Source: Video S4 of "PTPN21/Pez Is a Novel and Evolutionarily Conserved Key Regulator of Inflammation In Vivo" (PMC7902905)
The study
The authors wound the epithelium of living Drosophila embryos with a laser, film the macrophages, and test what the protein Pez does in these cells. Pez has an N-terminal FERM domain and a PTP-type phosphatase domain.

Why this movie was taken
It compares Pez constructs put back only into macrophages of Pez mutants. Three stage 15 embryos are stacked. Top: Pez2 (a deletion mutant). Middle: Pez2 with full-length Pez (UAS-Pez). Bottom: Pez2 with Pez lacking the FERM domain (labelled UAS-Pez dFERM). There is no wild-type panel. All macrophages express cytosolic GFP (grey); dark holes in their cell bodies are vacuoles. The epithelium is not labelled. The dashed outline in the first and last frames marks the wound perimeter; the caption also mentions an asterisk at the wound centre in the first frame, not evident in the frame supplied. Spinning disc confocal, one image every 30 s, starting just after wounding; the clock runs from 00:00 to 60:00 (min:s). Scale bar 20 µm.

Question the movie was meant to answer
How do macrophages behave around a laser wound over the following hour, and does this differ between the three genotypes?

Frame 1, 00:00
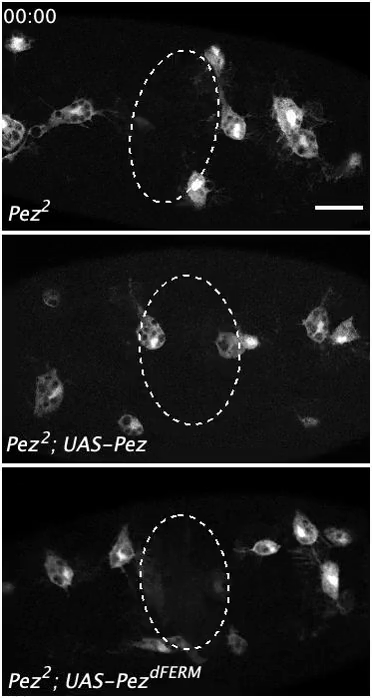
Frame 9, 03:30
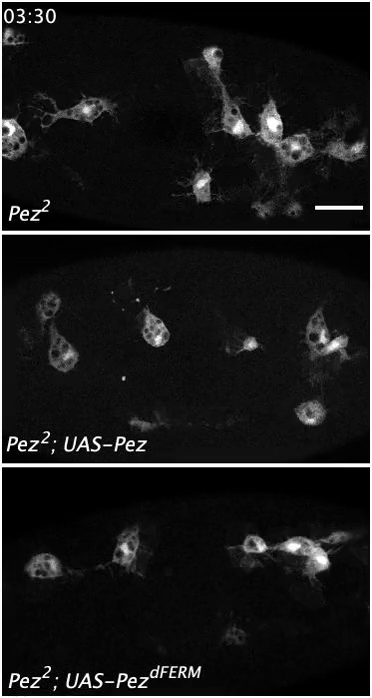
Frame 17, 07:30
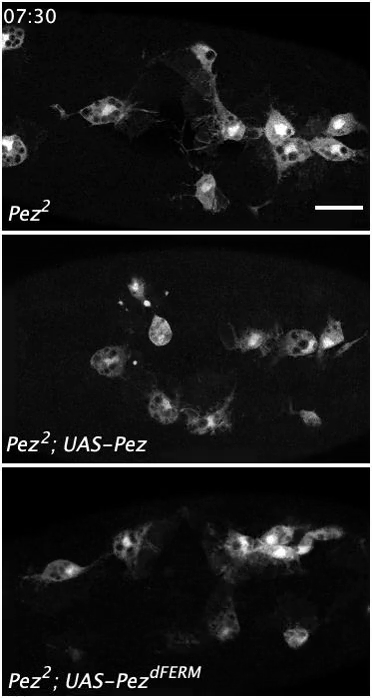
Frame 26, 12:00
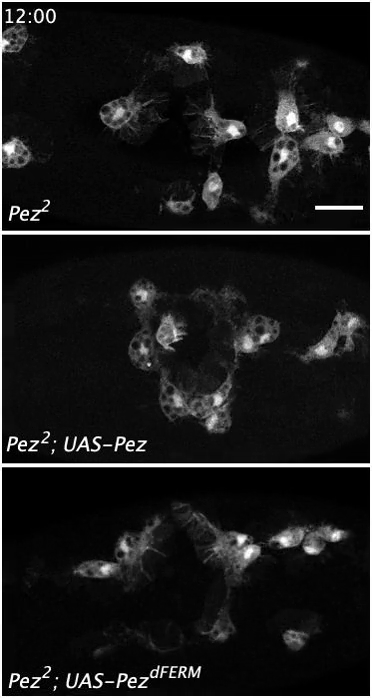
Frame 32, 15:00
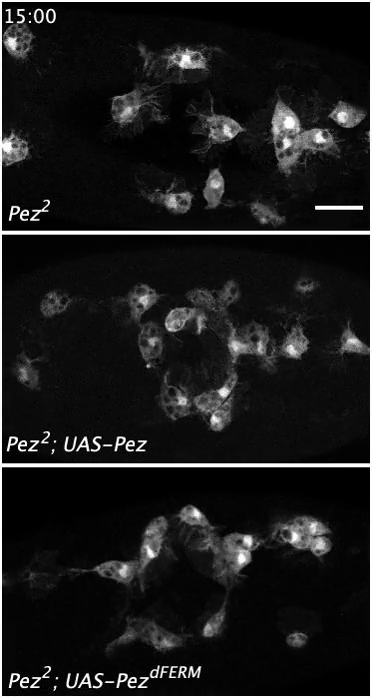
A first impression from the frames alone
The dense lower part of the full-length ring is seeded by cells that appear in place, not by cells seen crawling across the field. Seen: at 02:30-04:30 only faint streaks lie there. Two cells become visible by 06:00, a third joins by 11:30, and this group becomes the packed lower collar. None is seen travelling in from the visible outer cells. Inference: much of the early advantage over Pez2 may come from vertical supply from deeper tissue beside the wound, not from better lateral chemotaxis. The genotype comparison would then depend on hidden starting density or on the ability to climb between layers, which Pez itself might affect.

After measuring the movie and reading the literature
Some wound macrophages arrive from outside the view
Around a laser wound in a fly embryo, several immune cells become visible on the spot instead of being seen to crawl in; this happens in the rescued, normal and mutant embryos, was commonest in the one rescued embryo filmed, and cannot be linked to the gene Pez from single embryos.

What cannot be tested comes first: the films are flat views, one embryo per genotype, with no stated depth. Entry direction and its dependence on Pez cannot be decided from them.

What is seen. The packed lower side of the rescued embryo's ring has three founders. Two of three become visible in place; the third was in view from the first frame, faded to a rim, and returned while moving about 22 µm along and up the margin in 13 minutes. So the statement that none is seen travelling is wrong for one cell and right for two. The same embryo gains three further in-place cells on its upper margin, so this is not special to the lower side.

Is it special to the rescue? By one observer's strict count near the wound, in-place entries were rescue 5, Pez2 2, normal control 2, dFERM 0 and PezCB 0. Signal that was visible, faded and came back was also found in the rescue, dFERM and the control. These numbers cut both ways. The rescue is highest and two Pez-deficient embryos have none, which fits the reader's worry. But the normal control, which has Pez, matches Pez2, and its lower margin filled later. A detector covering the whole field gave similar numbers in the three main panels (8, 9 and 6), though it is crude. PezCB already had many macrophages in view. In the unwounded film I noticed no in-place entry away from the edges, in a smaller field.

The likely cause, inferred, is limited depth on a curved embryo: cells outside the volume crawl up or round to the wound and appear on arrival. Focus or tissue recoil may add to the early fading.

The paper partly answers the concern. Pez mutants have more ventral macrophages but recruit fewer (Figure S2D), so scarcity does not explain the mutant defect. Rescue was counted in at least 13 embryos per genotype and tracked paths were straighter (Figure 2G,H). Any cell whose body touches the perimeter counts, with the outline drawn through all z-slices. It does not split arrivals by direction or plot the rescue line's starting density. Nearest practice is a score limited to cells visible before wounding (PMC8060507).

Verdict: the appearance is real for two of three cells. The claim that vertical supply makes much of the rescue's advantage is untested and only weakly suggested. Counting entry direction in deep stacks would settle it.

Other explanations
(a) First reader's idea: out-of-plane supply contributes much of the rescue advantage, through hidden density or Pez-dependent climbing. About 12%. For: rescue 5 against Pez2 2 and dFERM 0 strict entries; rescue lower entries are earlier (bodies by frames 14-22) than Pez2 (frame 22) and control (frames 36-50). Against: entry is not absent from Pez2; control equals Pez2 in number and its lower margin is later. Mutants have more ventral macrophages than controls (Figure S2D, about 27 against 17 read from the plot), against low supply in mutants, but the rescue line's density is not plotted.
(b) Focus drift or tissue recoil without real cell movement: about 10% as the whole cause, plausible as part of the early fading. For: lower cells dim together in rescue and dFERM in the first 5 min; background also falls. Against: other rescue cells stay bright, and newcomers extend lamellae first. Mask area in the rescue was stable (77,997 to 77,393 px), a weak test.
(c) Weak GFP turning on, or division: under 3%; no dividing neighbour was seen in the frames viewed.

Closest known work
Nearest: PMC8060507 (opened): ventral stage 15 wounds in about 20 µm stacks; '% responders' counts only macrophages visible before wounding, to correct for local number. Same: starting number in view matters. Differs: no Pez, and entry from out of view is not scored in the passages read.
PMC7428013 (opened): macrophages sit in midline pores of the nerve cord; wound calcium signals reach deeper tissue. Differs: passages read do not follow those cells to wounds.
PMC2830251 (opened): superficial midline hemocytes, confocal depth limited.
PMC4985561 (opened): 3D tracking to wounds, pupal wing.
Stramer 2005 not returned by search, not read.
Left as new: only the small per-embryo tally here, untested across embryos.

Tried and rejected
My first draft said similar entry in all genotypes refuted the reader; the tally in checks did not support that (PezCB 0, dFERM 0 strict), so it is withdrawn. Birth detector: 8 Pez2, 9 rescue, 6 dFERM events in frames 3-45 anywhere in the field; nearly equal, but includes edges and lamellae and misses touching cells. Focus test by mask area usable only in the rescue. Frame-1 tracking contaminated by separators and outline. Pez2 fixed box included fixed graphics and was unusable. Cell 3 as the vanished lower-right cell rejected: about 85 px (35 µm) in roughly two minutes.

